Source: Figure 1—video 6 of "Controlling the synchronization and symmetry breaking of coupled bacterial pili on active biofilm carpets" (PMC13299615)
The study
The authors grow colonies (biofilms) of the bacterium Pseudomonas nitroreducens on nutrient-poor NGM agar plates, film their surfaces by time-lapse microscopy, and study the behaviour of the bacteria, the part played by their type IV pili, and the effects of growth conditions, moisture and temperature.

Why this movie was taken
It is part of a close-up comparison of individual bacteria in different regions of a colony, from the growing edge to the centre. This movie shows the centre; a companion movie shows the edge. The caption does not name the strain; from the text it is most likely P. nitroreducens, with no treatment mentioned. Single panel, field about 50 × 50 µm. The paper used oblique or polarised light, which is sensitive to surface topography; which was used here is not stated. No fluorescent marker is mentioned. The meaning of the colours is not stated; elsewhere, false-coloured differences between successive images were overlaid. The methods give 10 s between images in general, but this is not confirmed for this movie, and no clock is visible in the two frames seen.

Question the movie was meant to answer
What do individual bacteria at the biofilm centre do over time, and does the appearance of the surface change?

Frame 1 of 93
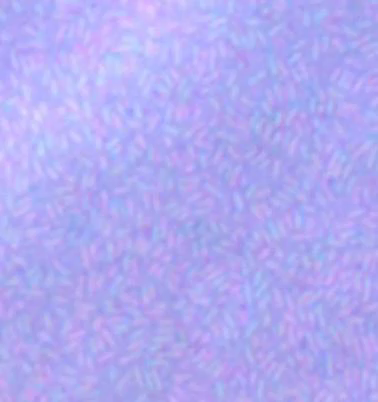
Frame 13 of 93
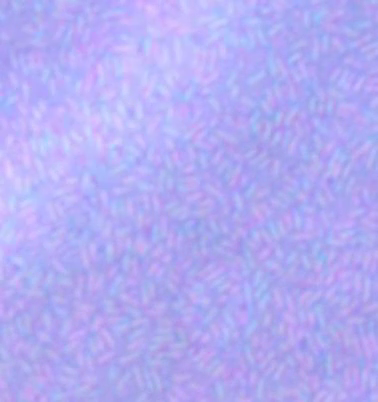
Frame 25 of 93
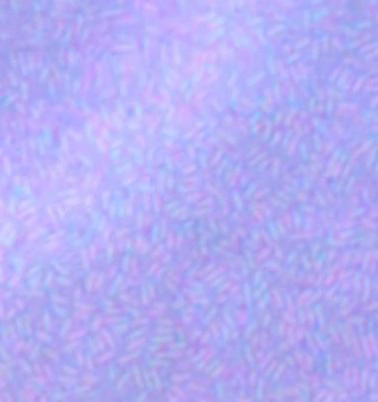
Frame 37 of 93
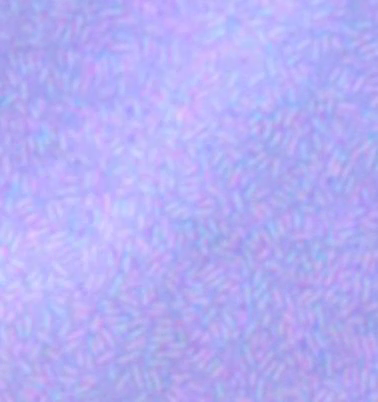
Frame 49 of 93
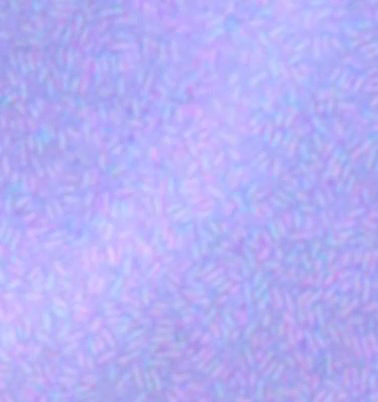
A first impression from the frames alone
The forward-and-back swing could follow surface slope, through bending of the mat or refraction. Seen: cells reach their greatest forward shift near the bright band, so displacement peaks about where brightness does. Inference: if brightness reports slope under oblique light, then lateral shift is proportional to slope. Two mechanisms predict exactly this: top cells of a bending layer swing sideways by about thickness times slope, and a tilted wet film refracts the image by about depth times slope. The notes rule out a drifting light over still cells, but not refraction by a travelling slope. Real squeezing and stretching of the mat is therefore less certain than the wave itself.

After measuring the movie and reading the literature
Cells swing forward under bright and dark waves
As a surface wave crosses this bacterial mat, nearly every tracked patch of cells shifts about a quarter of a micrometre forward with it, whether the wave looks bright or dark, which fits a link to surface tilt, but these movies cannot say whether tilt, light-bending or active squeezing causes the shift.

What cannot be tested comes first. No movie here has depth, height or reversed light, so the cause of the swing is open.

In the centre of a P. nitroreducens colony one bright band crosses a carpet of rods. The first reader saw that cells reach their furthest forward shift near the band and warned that tilt, by bending or refraction, would do this. The observation holds: 30 of 30 full-pass blocks move forward at the band, by about 0.29 um, with a lag to brightness of about one image. Still rods under the same moving brightness show no such shift.

A second movie goes further. In video 3, fronts travelling in opposite directions are bright and dark. Cells move forward in 111 of 116 bright-front blocks and 219 of 224 dark-front blocks, by 0.26 um, while placebo patches do not move. These blocks come from a few fronts in one movie. The result rules out moving light and fits a contrast that reports signed slope, which is also the authors' account. Brightness also follows displacement more closely than it follows the slope expected from local thickening alone.

Two results limit the slope-only reading. First, in the main movie 13-14 of 15 blocks remain behind their start after brightness has recovered and drift is subtracted, and passed patches match their earlier pattern less well than unreached ones over the same interval, about 0.75 against 0.87. Against this, the backward residual in video 3 is weak: 79 of 116 and 112 of 193 blocks, with one sector reversed (37 of 89). I therefore claim it for the main movie's single passage only. A plain time trend describes it as well as a height term.

Second, sign. Refraction moves an image downhill, and so does bending of a layer held below (inference). The paper draws waves moving toward a rising edge; on that shape both mechanisms would push cells backward. They go forward. Either the drawn shape does not apply here, or active in-plane motion matters more than tilt. The light direction is not given, so this cannot be settled.

The caution is thus partly supported: most of the swing is slope-linked (R2 0.79) and should not alone be read as contraction; but refraction or bending is not shown. The nearest opened paper is the source itself, which reports contrast reversal and mentions displacement without plotting it. What is left as new is the direction, size and contrast-independence of the swing. Two likely precedents could not be read. Confocal tracking at several depths, or a height map, would decide.

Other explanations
In-plane squeezing by pili, with slope arising from thickening ahead and thinning behind: about 25%. For: -2% divergence ahead, +4% behind; it gives uphill-forward slope where the shift peaks, agreeing with the paper's drawing (inference). Against: predicts reversed contrast on the leading flank, where brightness is in fact already at 30-60% of its peak, if thickening is local.
Refraction by a tilted film over still cells: about 10%. For: in phase, sign-invariant with contrast. Against: wrong sign if the paper's polarity holds; lasting backward residual 13-14/15 and loss of matching in the main movie. A contribution is not excluded; in video 3 the residual is too mixed to exclude it.
Pure passive bending: about 10%. Same for and against.
Moving light over still cells: <2%. 
Stage drift or tracking error: <3% for the swing; about 25% for the backward residual.

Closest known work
PMC13299615 (opened): nearest. Same: contrast is signed slope, cells are displaced at the wave. New here: direction (forward), size (about 0.26 um), independence from contrast sign, near-zero lag to brightness. PMC13493441 (opened): water surface, apparent pattern shift proportional to minus the surface gradient; the refraction rival's optics, no bacteria. Liu et al. 2024a and Xu et al. 2023, cited by the source, may already report cell displacement in pilus-driven waves; not found in the open collection and not read.

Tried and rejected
Moving light over still cells. Stage drift as cause of the swing. A backward step common to all fronts: narrowed, because video 3 is mixed and one sector is opposite. Local squeezing as the sole source of brightness: disfavoured by profile shape. Displacement direction against local normal in the main movie: r 0.53, undecided. Half-height hysteresis: inconsistent sign. Low-contrast gap between fronts in video 3: forward excursions mostly 0.6-1.9 px but a few only 0.13-0.4 px, and backward excursions are of similar size; quiet blocks 0.28 median over a shorter search window, so only suggestive. Absolute time: no clock.

